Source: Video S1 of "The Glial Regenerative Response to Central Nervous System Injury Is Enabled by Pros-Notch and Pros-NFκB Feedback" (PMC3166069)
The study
The authors dissect the ventral nerve cord (part of the central nervous system) from Drosophila larvae, about 96 h after egg laying, stab it from the dorsal side with a fine tungsten needle into the neuropile (the region of axon bundles and the glia that enwrap them), keep it in culture, and test how glia respond and which genes are involved.

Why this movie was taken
It is part of the basic description of the injury in wild-type, without any gene manipulation of the response (UASDsRed/+;G9/+;repoGAL4/+). Three panels show the same view: left, merge; middle, G9-GFP, a protein trap labelling all CNS axons (green in merge); right, DsRed driven by repoGAL4 in all glia except midline glia (magenta in merge). Longitudinal view, anterior up. Confocal, projections of several slices taken 1 µm apart; 8 frames, 1 to 2 h between scans, from 0 to 13 h after stabbing (clock at lower left). No scale bar; the wound is not marked in the frames.

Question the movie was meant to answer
What happens to the wound, the axonal neuropile and the glia over the hours after stabbing?

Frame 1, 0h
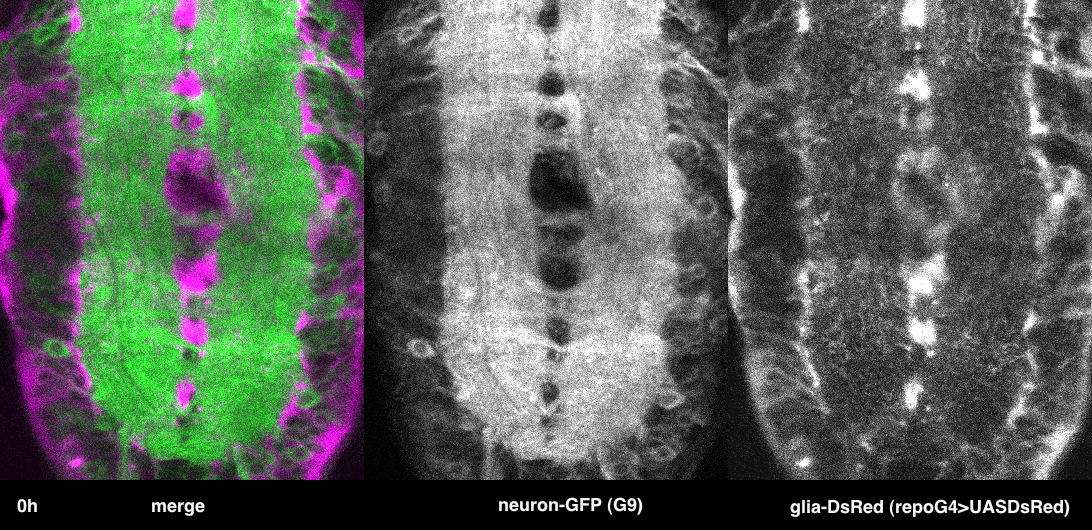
The larval ventral nerve cord bundles its axons into a central neuropile, flanked by a cortex that holds the neuronal cell bodies. G9-GFP fills the neuropile with longitudinal and crossing fibres and faintly outlines the cortical cell bodies. The repo-positive glia support and insulate this tissue: DsRed marks them along the cord surface, at the neuropile-cortex border and in a row of clusters along the midline, where they occupy regularly spaced, axon-free gaps. Most GFP-dark midline holes are therefore normal anatomy filled by glia, not damage.

The stab should sever axons and crush nearby glia. Larval CNS glia are known to engulf neuronal debris and can proliferate under some conditions, so the experiment asks whether they react to the injury and whether the neuropile deteriorates or is restored.

At 0 h the wound is probably the largest midline gap, which lacks axonal GFP and, unlike most neighbouring gaps, has no bright glial cluster, only weak, diffuse DsRed in and around it. Its irregular outline extends into the neuropile on one side, as expected if the needle tore tissue there. The smaller, weakly labelled gap just behind it may also be affected. Elsewhere the axon tracts look continuous and the glial borders largely in place, so the visible damage is still local.

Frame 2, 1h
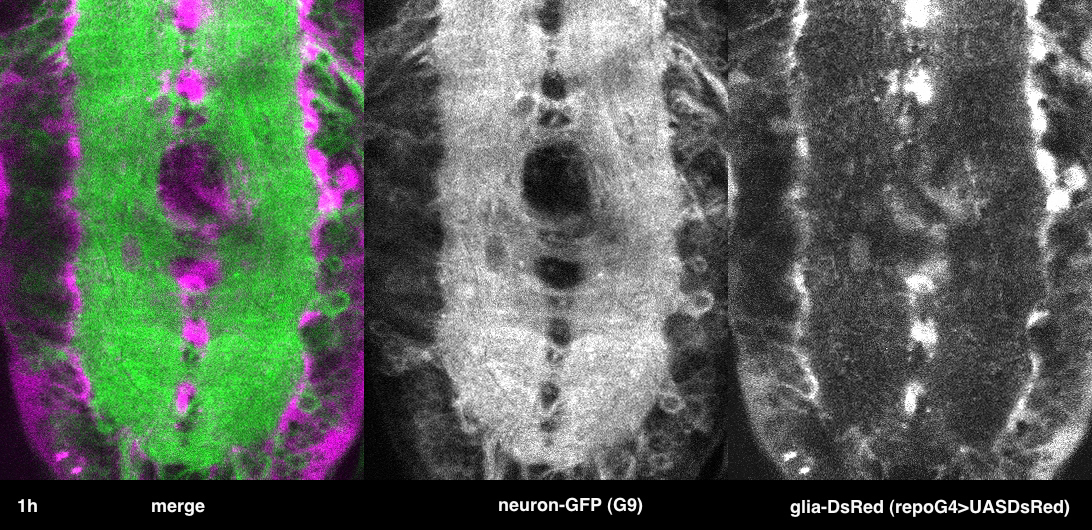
The wound is opening rather than closing in this first hour. The axon-free hole is rounder and covers about one and a half times its earlier area, and the axons on its torn side run in streaks that bow around it. Severed and stretched fibres probably retract and the tissue relaxes or swells around the cut. Early axon breakdown could add to this, but the surrounding tracts still hold their GFP, so there is no sign yet of widespread loss. The weakly labelled gap just behind is now narrower and crossed by GFP-positive fibres, perhaps squeezed by the expanding hole.

The weak ring of repo-positive material seen at 0 h now appears as curved strands either side of a DsRed-free slit, with streaks reaching into the torn neuropile. These could be glial processes lining the wound or remnants of damaged glia. The glial cluster just ahead gains a bright side lobe, and a small axon-poor patch with faint DsRed, possibly a glial cell or a vacuole, appears in the neuropile beside the midline. Nearby glia may be enlarging or shifting, but a slight focus shift, suggested by the changed cortical cells, could contribute to all these differences.

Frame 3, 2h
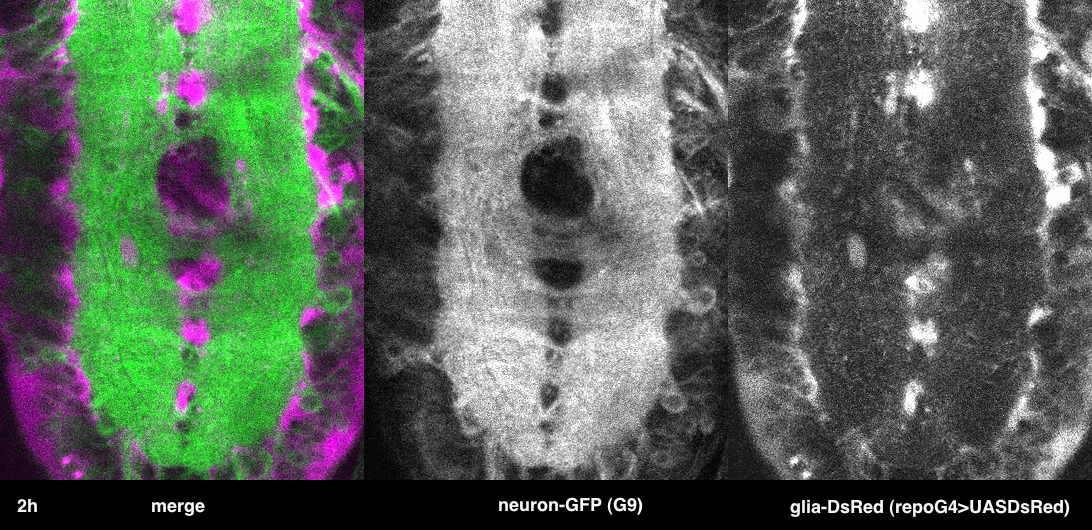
The wound's fast opening slows sharply: between 1 and 2 h the axon-free hole grows by only about 6% in area, becoming slightly longer and wider. This fits an early mechanical phase, retraction of cut fibres and relaxation of the tissue, that is fading. Axons still bow around the hole and keep their GFP, although the hazy, GFP-poor patch in the neuropile just behind its torn side, faint since 0 h, is now more distinct. Damaged axons may be breaking down there.

The glia have not filled the wound. Weak DsRed strands persist inside it and along its posterior rim, while the streaks in the torn neuropile are fainter and more broken, with one compact bright spot beside the hole. That could be a rounded-up process, a glial fragment or a small cell. The lobe beside the glial cluster ahead of the wound is brighter and more sharply bounded. The oval patch beside the midline also has stronger, sharply bounded DsRed and stands out slightly less as a GFP gap, so it is more likely a glial cell body than a vacuole. Both changes could reflect focus rather than activation.

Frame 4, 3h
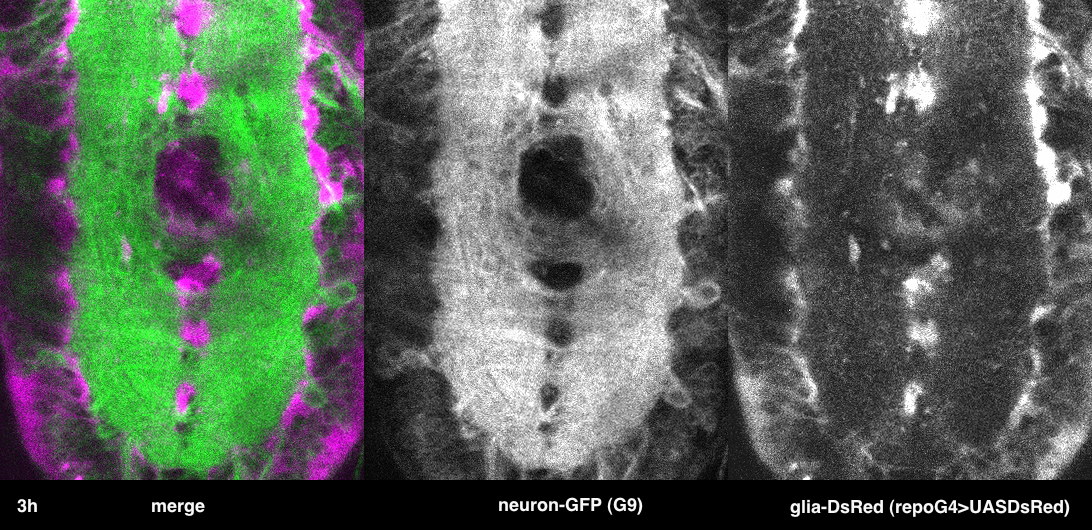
The wound is still enlarging slowly: the axon-free hole grows by about another 14% in area and its outline becomes more angular. Continued growth after the fast opening suggests that recoil of cut fibres is not the whole story; swelling, or loss of dying tissue at the rim, could add to it. Reviewed fly work links such expansion to clearance as neurons and glia die [PMC9008705], but clearance is not visible here. The axons around the hole still curve past in continuous streaks.

The neuropile on both sides of the wound is becoming pitted. Small round GFP-poor spots appear on the side opposite the tear, and mottling shows near the torn rim, while the neuropile well behind stays even. Most of the spots opposite the tear have no extra DsRed, so they are more likely small vacuoles among damaged axons than glial cell bodies.

Repo-positive material is spread through the torn neuropile as a faint, patchy cloud where there had been one compact spot; processes may be extending or fragments dispersing. The hole remains unfilled. The oval glial profile beside the midline has narrowed to a bright sliver and no longer makes a GFP gap, so its shape or its depth has changed.

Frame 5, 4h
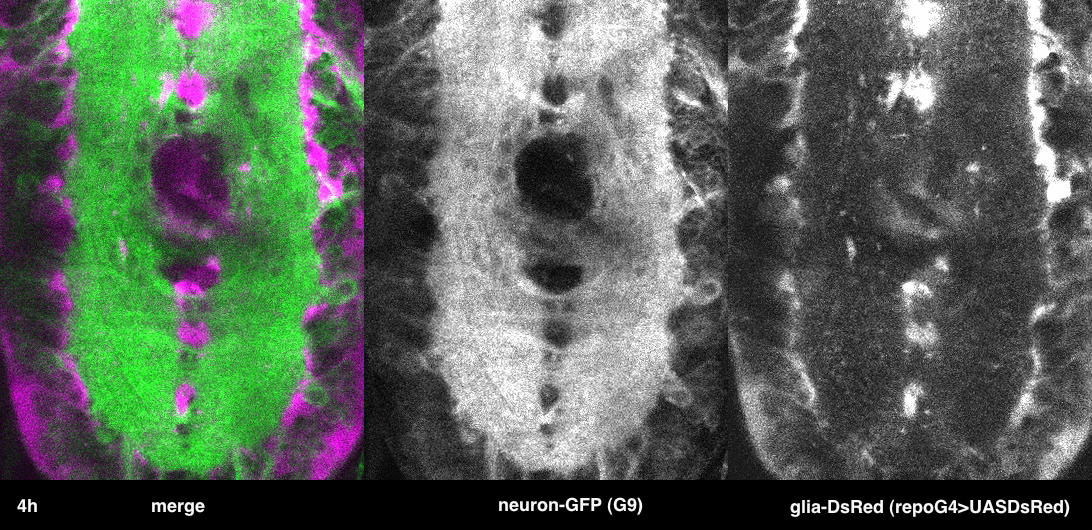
The wound is now at its largest so far. The axon-free hole has grown by about another 11% and is roughly twice its 0 h area, so it has enlarged gradually since 2 h. The larger, glia-bearing midline gap behind is widening too, and its DsRed occupies less of it. Tissue is therefore probably swelling apart or being lost along this stretch of the midline, not only at the needle track, though a depth change could also contribute.

The neuropile between the two gaps is dim and streaky in G9-GFP, and in part of this strip DsRed is low too. On the torn side, ahead of the wound, a small GFP-poor spot has become an elongated pocket with no matching glial signal, and round GFP-poor spots persist opposite the tear, mostly without DsRed. Fluid-filled vacuoles opening as damaged axons break down or separate would explain them.

Repo-positive strands form a band along the posterior part of the hole and its rim, perhaps glial processes lining the cavity, but they do not fill it. A compact DsRed spot is again visible beside the hole, so its earlier replacement by a diffuse cloud was probably not lasting dispersal. More distant axon tracts remain even.

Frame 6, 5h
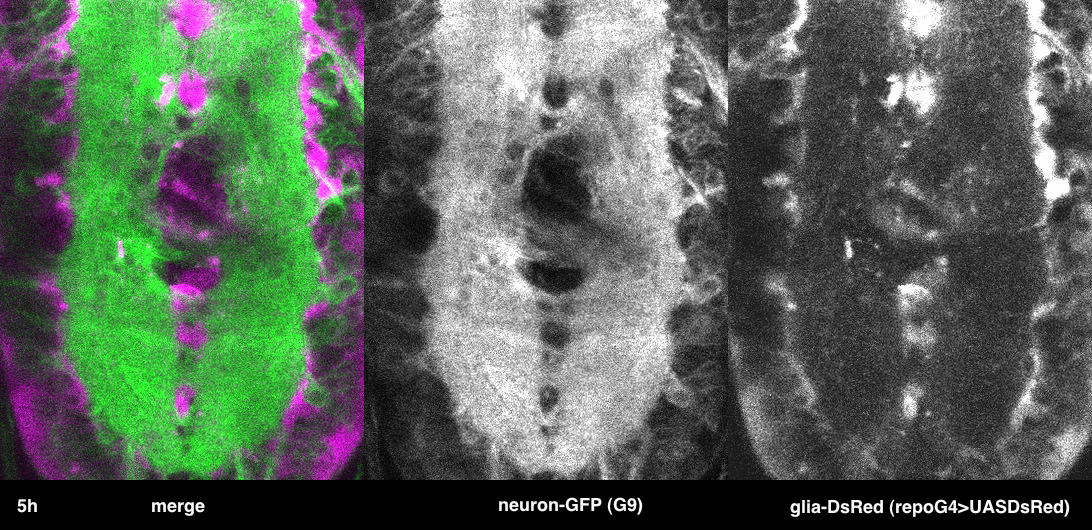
The wound reverses from enlarging to shrinking. The axon-free hole loses nearly a fifth of its area, its anterior part is hazier, and faint GFP-positive strands cross it. A sharp axon bundle now outlines its anterior rim opposite the torn side. Tissue may be relaxing inward, but a shift to a slightly different depth could also expose these fibres, so this is not yet clear closure.

Vacuolation of the neighbouring neuropile continues meanwhile. Just outside that bundle, a round GFP-poor profile has become distinct, with another behind it; neither has raised DsRed, so they are probably vacuoles rather than glia. The elongated pocket on the torn side is shorter but remains.

Repo-positive strands form a more obvious loop in the hole, with a compact bar on its anterior side. Beside the glia-bearing gap behind, axonal GFP has brightened into a ragged patch with small dark holes, and the bright glial sliver next to it now carries a fine process with puncta reaching toward the midline. Swollen or compacted damaged axons being contacted by glia would fit; engulfment is not shown.

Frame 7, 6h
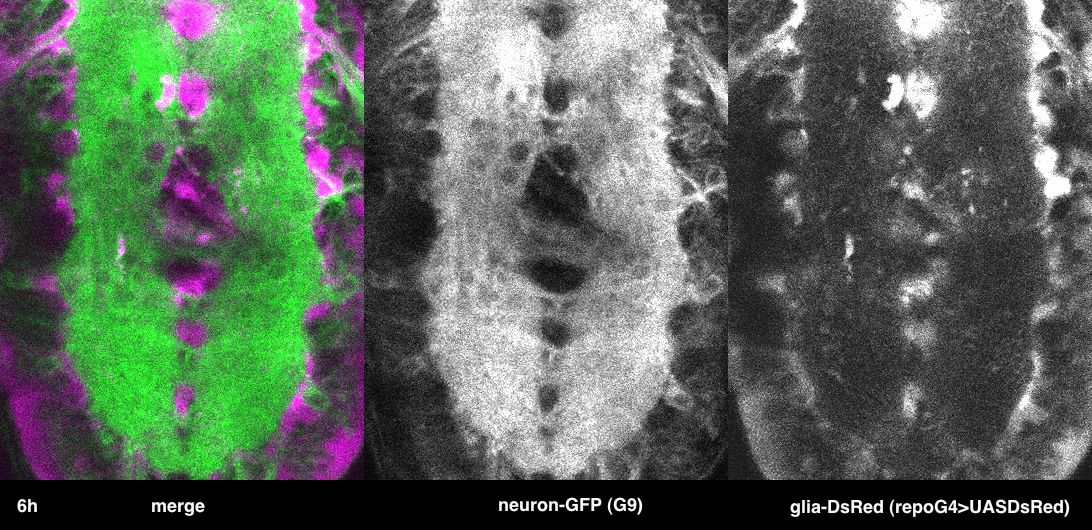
The wound is narrowing faster, mainly at its front end, while glial material occupies more of what remains. The axon-free hole loses about a quarter of its area in this hour and goes from a broad oval to a triangle. A GFP-positive strand, hinted at 5 h, now cuts off a small round pocket at its anterior edge, which supports real inward movement of tissue, although depth could contribute. The posterior corner still extends as a cleft into the torn neuropile, so closure is uneven.

Repo-positive material inside is brighter and more clumped, especially the bar on the anterior side of the slit, and more discrete DsRed puncta dot the torn neuropile where signal was diffuse. Glial processes probably reach into the damaged tissue; the puncta could be process tips, fragments or debris-laden glia. The glia-bearing gap behind has not filled: its DsRed is blurrier but still confined to the posterior part.

Shrinkage of the wound does not mean the neuropile around it is sound. Round GFP-poor profiles now flank it on both sides, mostly without raised DsRed, including the one beside the anterior rim, so vacuoles fit better than glial cell bodies. The ragged bright axonal patch seen at 5 h is largely gone, so it was not a lasting structure in this plane.

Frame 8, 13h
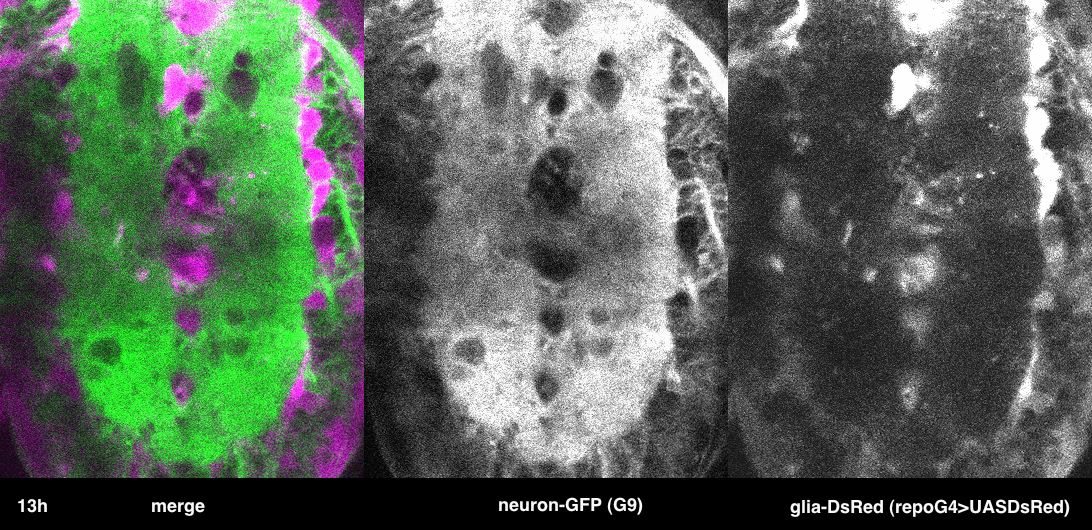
The wound has become smaller and more subdivided, but after 13 h it is still not closed. The axon-free triangle is now a narrower, shorter oval about half its 6 h area and smaller than at 0 h, crossed by GFP-positive strands, and the sharp cleft at its posterior corner has blurred into a hazy, GFP-poor patch. Tissue has probably drawn inward, though with seven hours unsampled the pace is unknown.

Repo-positive strands form a loose mesh over most of the hole and fan into the torn neuropile, where a line of puncta persists. Glial processes probably bridge the damage, with or without debris uptake. The gap behind has shrunk too, and glial signal now fills most of it.

Farther from the wound, smooth GFP-poor holes now interrupt the neuropile on both sides, ahead and behind, mostly without matching DsRed. One on the torn side lies where the elongated pocket opened at 4 h, so some probably grew from earlier damage. Vacuoles are likely, although culture damage or cells exposed by a depth change remain possible, since the posterior midline glia have also faded. Axonal GFP has dimmed mainly opposite the torn side; there the dim zone ends abruptly behind the wound, so uneven imaging may contribute to it.

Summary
The larval nerve cord's neuropile is a dense bundle of axons, bordered and punctuated by repo-positive glia that support and insulate it. Stabbing left an axon-free hole at the midline, torn into the neuropile on one side. The hole gained about half its area in the first hour, probably as cut fibres retracted and tissue relaxed or swelled, then grew more slowly to a maximum at 4 h, about twice its 0 h area. A hazy, GFP-poor patch behind the torn side, faint from the start, became more distinct, and from 3 h small round GFP-poor spots, mostly without DsRed and probably vacuoles, pitted the neuropile beside the wound.

From 5 h the hole shrank and GFP-positive strands crossed it. By 13 h it was about a third of its maximum and somewhat smaller than at 0 h, but still open. Weak glial material ringed the hole from 0 h. It became brighter and more clumped at 5 to 6 h and formed a mesh over most of the remaining hole by 13 h, with puncta in the torn neuropile, so glial processes probably bridge the damage. Also by 13 h, axonal GFP had dimmed mainly opposite the torn side, and larger holes interrupted neuropile farther away.

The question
The movie answers it largely for the wound. The wound first enlarges (fast to 1 h, slowly to 4 h) and then shrinks (5, 6 and 13 h) without closing; this is the clearest result, and it matches the expansion then shrinkage described for stabbed and crushed larval cords [PMC5004445]. The neuropile beside the wound deteriorates while the wound grows and is still pitted when it shrinks at 6 h, so shrinkage is not full restoration. Glia occupy a growing share of the hole from 6 h, partly because the hole shrinks around them. In other work such glia invade holes, engulf debris and proliferate [PMC5004445]; here engulfment, glial division and axon regrowth are not shown. One plane range, drifting focus, no unstabbed control and the gap from 6 to 13 h limit the answer.

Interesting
The wound reverses from opening to shrinking between 4 and 5 h, before glia fill more of it at 6 h. Glia might pull or support the edges, or swelling might simply subside. I am fairly sure of the reversal, unsure of the cause. Ablating glia or blocking their actomyosin, with full-depth volume measurements, would test this.

The glial cluster just ahead of the wound gains a bright lobe beside the midline by 1 to 2 h, while the wound is opening, and keeps it; at 13 h this is a large body next to a DsRed-poor gap. Glia could be enlarging, moving or dividing. Confidence is low to moderate, because depth changed. Nuclear repo labelling, single-cell tracking and a mitosis marker would separate these.

Round holes appear first beside the wound and, by 13 h, farther ahead and behind. In the study's second wild-type film, holes around the wound at 6 h are mostly gone by 20 h, and in its Notch mutant film holes remain abundant at 17 h, so vacuoles that can be repaired are the likeliest reading. Culture damage or structures exposed by focus are not excluded for the late, distant ones. Unstabbed cultured cords, denser z-stacks, membrane and cell-death markers, and electron microscopy would help.

